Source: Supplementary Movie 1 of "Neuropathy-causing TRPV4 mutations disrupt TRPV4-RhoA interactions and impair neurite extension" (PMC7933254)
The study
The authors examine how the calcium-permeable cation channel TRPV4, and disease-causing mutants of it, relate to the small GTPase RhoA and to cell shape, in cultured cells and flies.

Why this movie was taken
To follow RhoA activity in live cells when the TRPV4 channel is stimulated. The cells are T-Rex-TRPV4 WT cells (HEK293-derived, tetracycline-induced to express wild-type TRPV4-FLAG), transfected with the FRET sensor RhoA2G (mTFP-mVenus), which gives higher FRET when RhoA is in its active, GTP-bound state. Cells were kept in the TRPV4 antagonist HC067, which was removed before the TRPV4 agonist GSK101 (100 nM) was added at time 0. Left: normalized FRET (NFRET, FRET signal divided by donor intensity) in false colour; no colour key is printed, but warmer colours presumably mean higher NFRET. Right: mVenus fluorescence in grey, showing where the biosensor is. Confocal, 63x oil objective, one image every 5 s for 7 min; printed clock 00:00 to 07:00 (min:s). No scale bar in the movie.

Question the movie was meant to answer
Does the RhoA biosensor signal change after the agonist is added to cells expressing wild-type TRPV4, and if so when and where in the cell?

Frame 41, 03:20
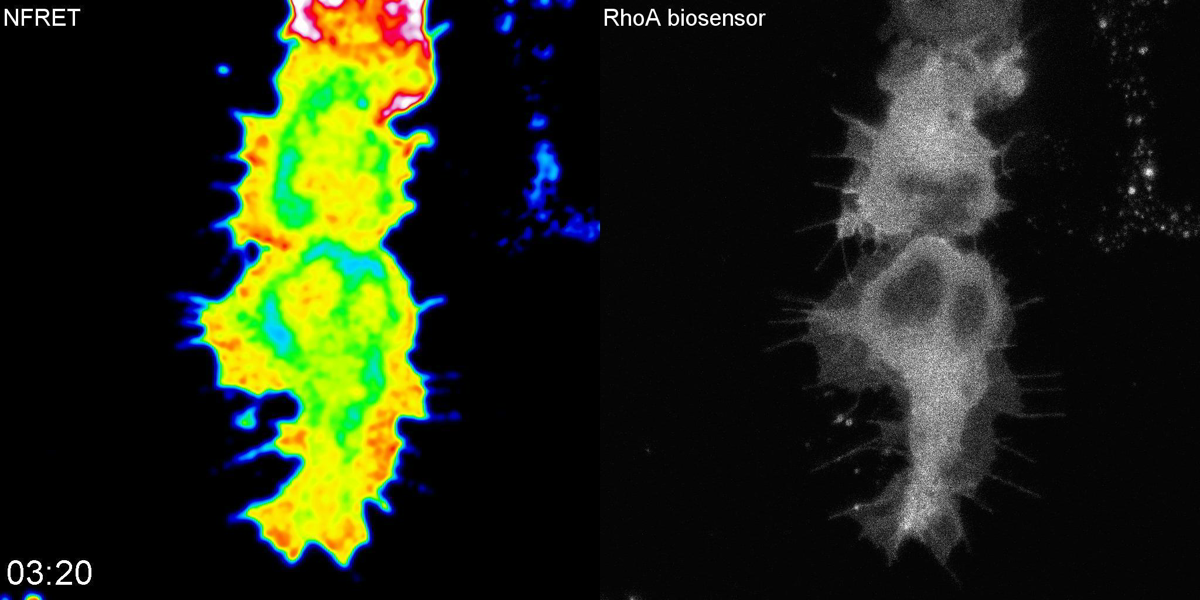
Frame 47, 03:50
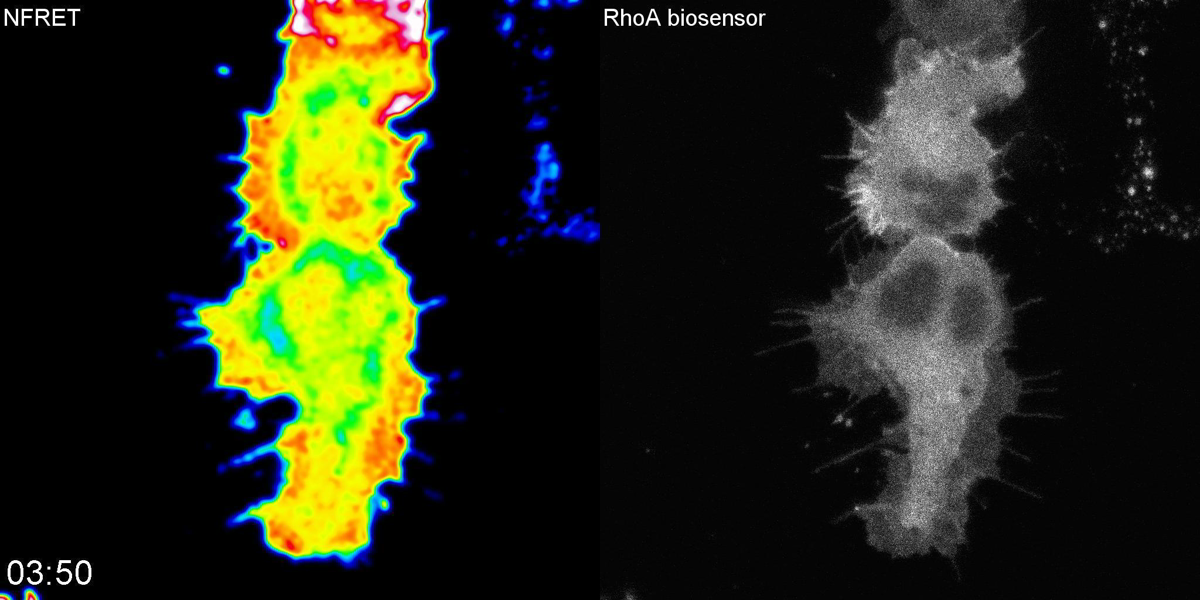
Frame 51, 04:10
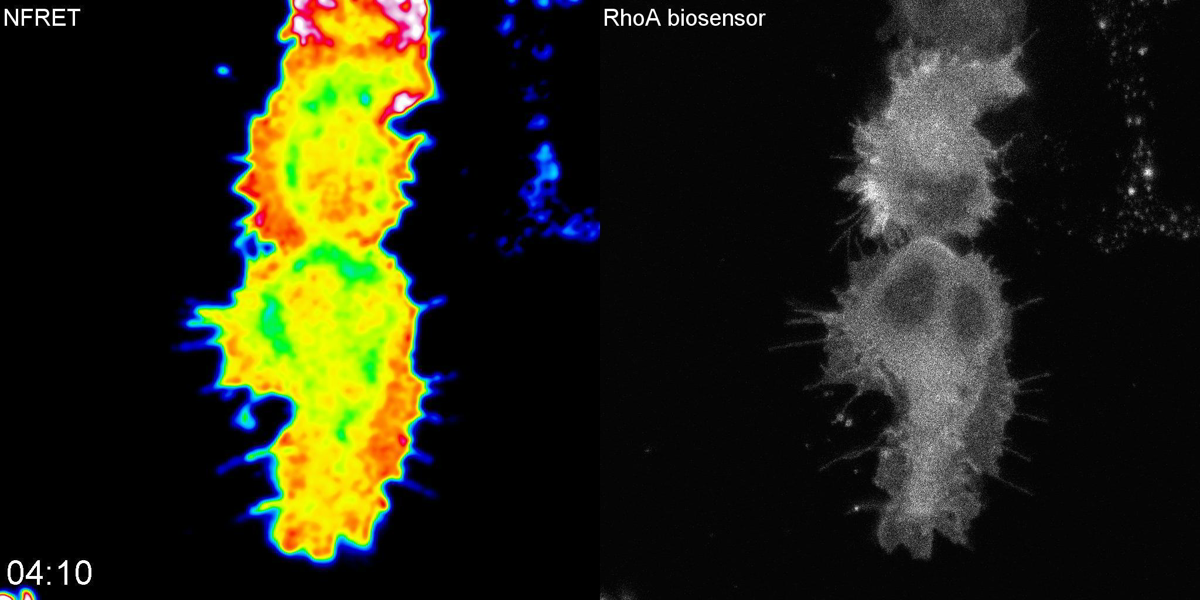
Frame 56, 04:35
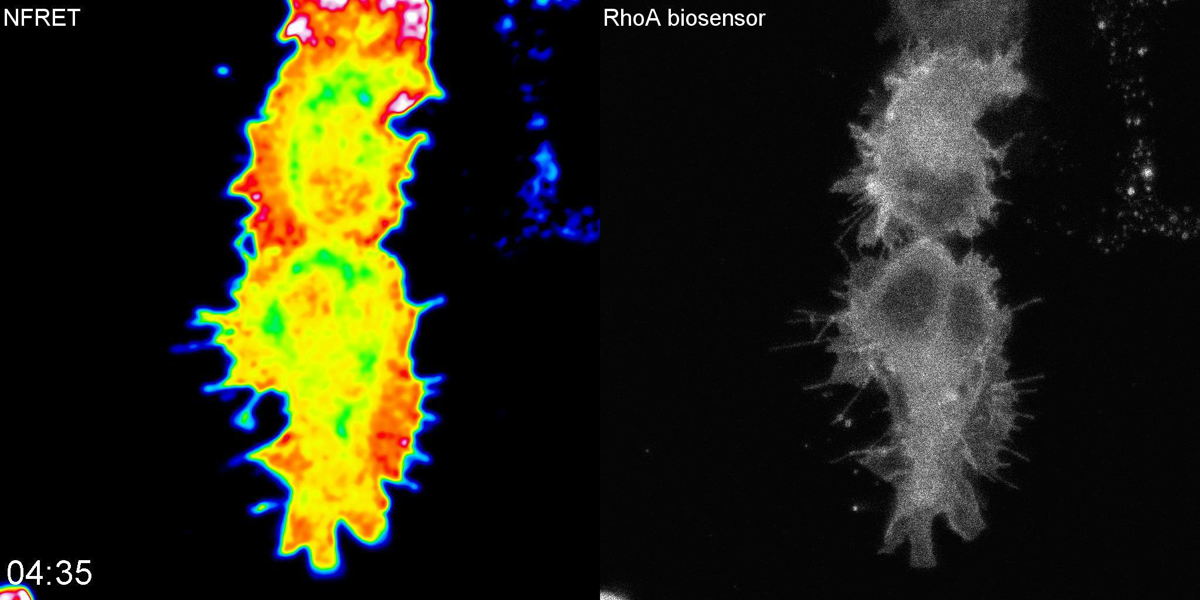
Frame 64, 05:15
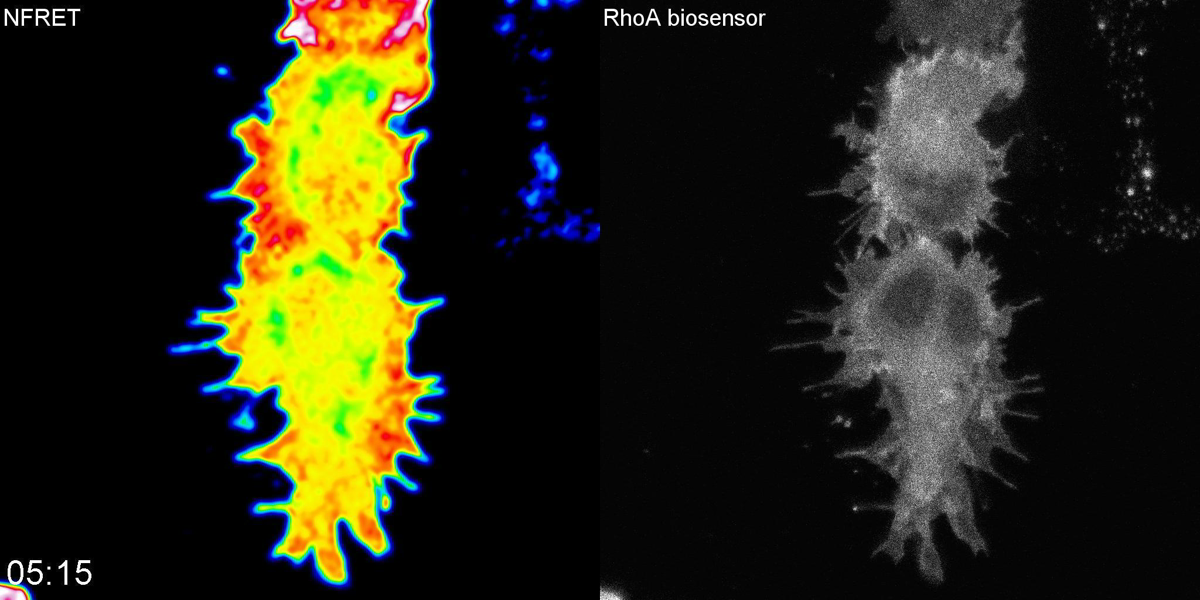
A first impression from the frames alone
RhoA sensor appears to leave the cytosol for thin margins and processes as it is activated. Seen: during the NFRET rise the lower cell's cytosolic mVenus falls (about 17% between 03:35 and 04:35 in the notes) while total signal holds and thin margins brighten. Fine processes that were barely detected in the NFRET panel before the rise are more continuous around 04:35-05:20. Established: inactive RhoA is held in the cytosol by GDI, and active RhoA is on membranes. Inference: membrane-rich, volume-poor structures should gain most, as seen, so location could serve as a second readout independent of FRET. Outward flow of cytoplasm, cell flattening or volume change remain alternatives.

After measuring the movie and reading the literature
RhoA sensor dims inside, brightens at cell margins
After the calcium channel TRPV4 is switched on, a fluorescent RhoA sensor clearly dims in the cell body of 4 of 7 cells whose activity signal rises, which fits activated RhoA moving onto membrane, but moving cytoplasm and changing cell shape were not ruled out.

Two things need stating first. The tests that would decide the cause, an inert cytosolic fluorophore, a membrane marker and a sensor that cannot bind GDI or membrane, are absent from these files. And the effect is clear in only 4 of the 7 cells whose NFRET rises.

Inactive RhoA is held in the cytosol by GDI and active RhoA sits on membrane, so a sensor built from RhoA should relocate on activation. In the main movie's lower cell, cytosol dims from about frame 46, by 12-18% in two central boxes at frames 55-58 but only 5-10% in two others, while both nuclei stay level. The step exceeds any earlier change over the same interval. Core loss (-21.7) is nearly matched by outer gain (+23.6), though 61% of that gain is in area that had been empty. The upper cell shows 9%. Bleaching and focus do not fit the level nuclei.

The fine-process claim fails as a generality: 2 of 6 gain sensor and 4 fall or disappear, and the NFRET panel is thresholded and blurred.

In Movie 4, cytosolic sensor falls 14-22% where LifeAct rises 14-50%, the best evidence against simple dilution. But LifeAct is not inert, out-of-core sensor also falls, and one box falls without much NFRET change. Movie 2's upper cell dims with a level nucleus, but 45 s after NFRET onset and after its tip had begun to brighten; its lower cell loses only 5%. Movie 3 does not discriminate: the responding cell had already fallen by a similar amount before its main calcium rise. Movie 5 is equivocal. In the main movie the cytosol does not recover as NFRET declines.

Seen: cytosolic dimming in 4 of 7 cells, and margin gain in the main lower cell. Untested: why. I put membrane partition as a substantial part of the dimming at about 50%, with outward flow and shape change about 38%.

The paper prints these mVenus frames in Fig. 5c but plots only NFRET and calcium, and no passage found describes relocation. Stimulated RhoA translocation is known by fractionation and cytosolic dimming is the standard readout of location-based Rho sensors. What remains is a new instance of known biology: the sensor's own channel may carry a second readout, confounded by shape. Modest interest.

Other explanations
(1) Cytoplasm moving outward, body thinning, margins spreading and folding: about 38% as the main cause. For: 61% of outer gain is in formerly empty area, folds appear at the same frames, tip gain precedes cytosol loss in Movie 2. Against: LifeAct rises where mVenus falls in Movie 4; cytosol beside unchanged nuclei dims. It almost certainly contributes to the margin gain.
(2) Photobleaching: about 3% for the step; nuclei do not fall with it, but it may explain the later decline and the trends in Movie 3.
(3) Focus drift: about 4%; total and nuclei hold through the step.
(4) Swelling, pH or quenching: about 5%; nuclei should dim too and do not.
(5) FRET changing mVenus brightness: very unlikely; higher FRET should not dim acceptor (established photophysics; excitation lines).
(6) Processes only: thresholding and blur plus thickening or retraction; probably most of that sub-claim (inference).

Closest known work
Nearest opened: PMC3679036 (passages): CCK, via PKC-alpha and RhoGDI1 phosphorylation, moves RhoA from cytosol to membranes within 5 min. Same direction and timescale; differs in fractionation of endogenous RhoA in acini, not a live sensor or TRPV4.
PMC8445605 (opened): location-based Rho sensors read activity from the fall in cytosolic intensity (10% single, 40% improved). Same readout; probe is a binding domain, not RhoA. It warns that FRET sensors may not localise like endogenous Rho and that shape changes alter intensity.
PMC4592971 (opened): RhoA FRET sensor retaining GDI regulation, layout analogous to an earlier probe; no cytosolic depletion quantified in passages read.
PMC6910825 (opened): commentary on labelled Cdc42/RhoA at membranes and GDI extraction.
PMC11548655 (opened): ionomycin raises RhoA FRET; states the active-membrane/inactive-cytosol cycle as established.
Michaelson 2001 (PMC2193662) is cited there; not opened.
Left as new: only the observation that the RhoA2G mVenus channel itself dims in cytosol during TRPV4 stimulation, in 4 of 7 cells.

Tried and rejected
Bleaching, focus and clipping as cause of the step: rejected by level nuclei, near-constant total and no clipped pixels in the box tested. Vacuole rims as membrane marker: no enrichment. Fixed boxes on processes: 2 of 6 gain. Movie 2 cyt_low and Movie 3 L_bot/L_nuc: contaminated by movement. Movie 3 as a calcium-linked within-field control: withdrawn, because the responding cell fell by a similar amount before the main calcium rise. A fixed lag of location behind NFRET: withdrawn, lags run from 0 to 45 s. Not runnable: inert marker, membrane marker, sensor mutants.

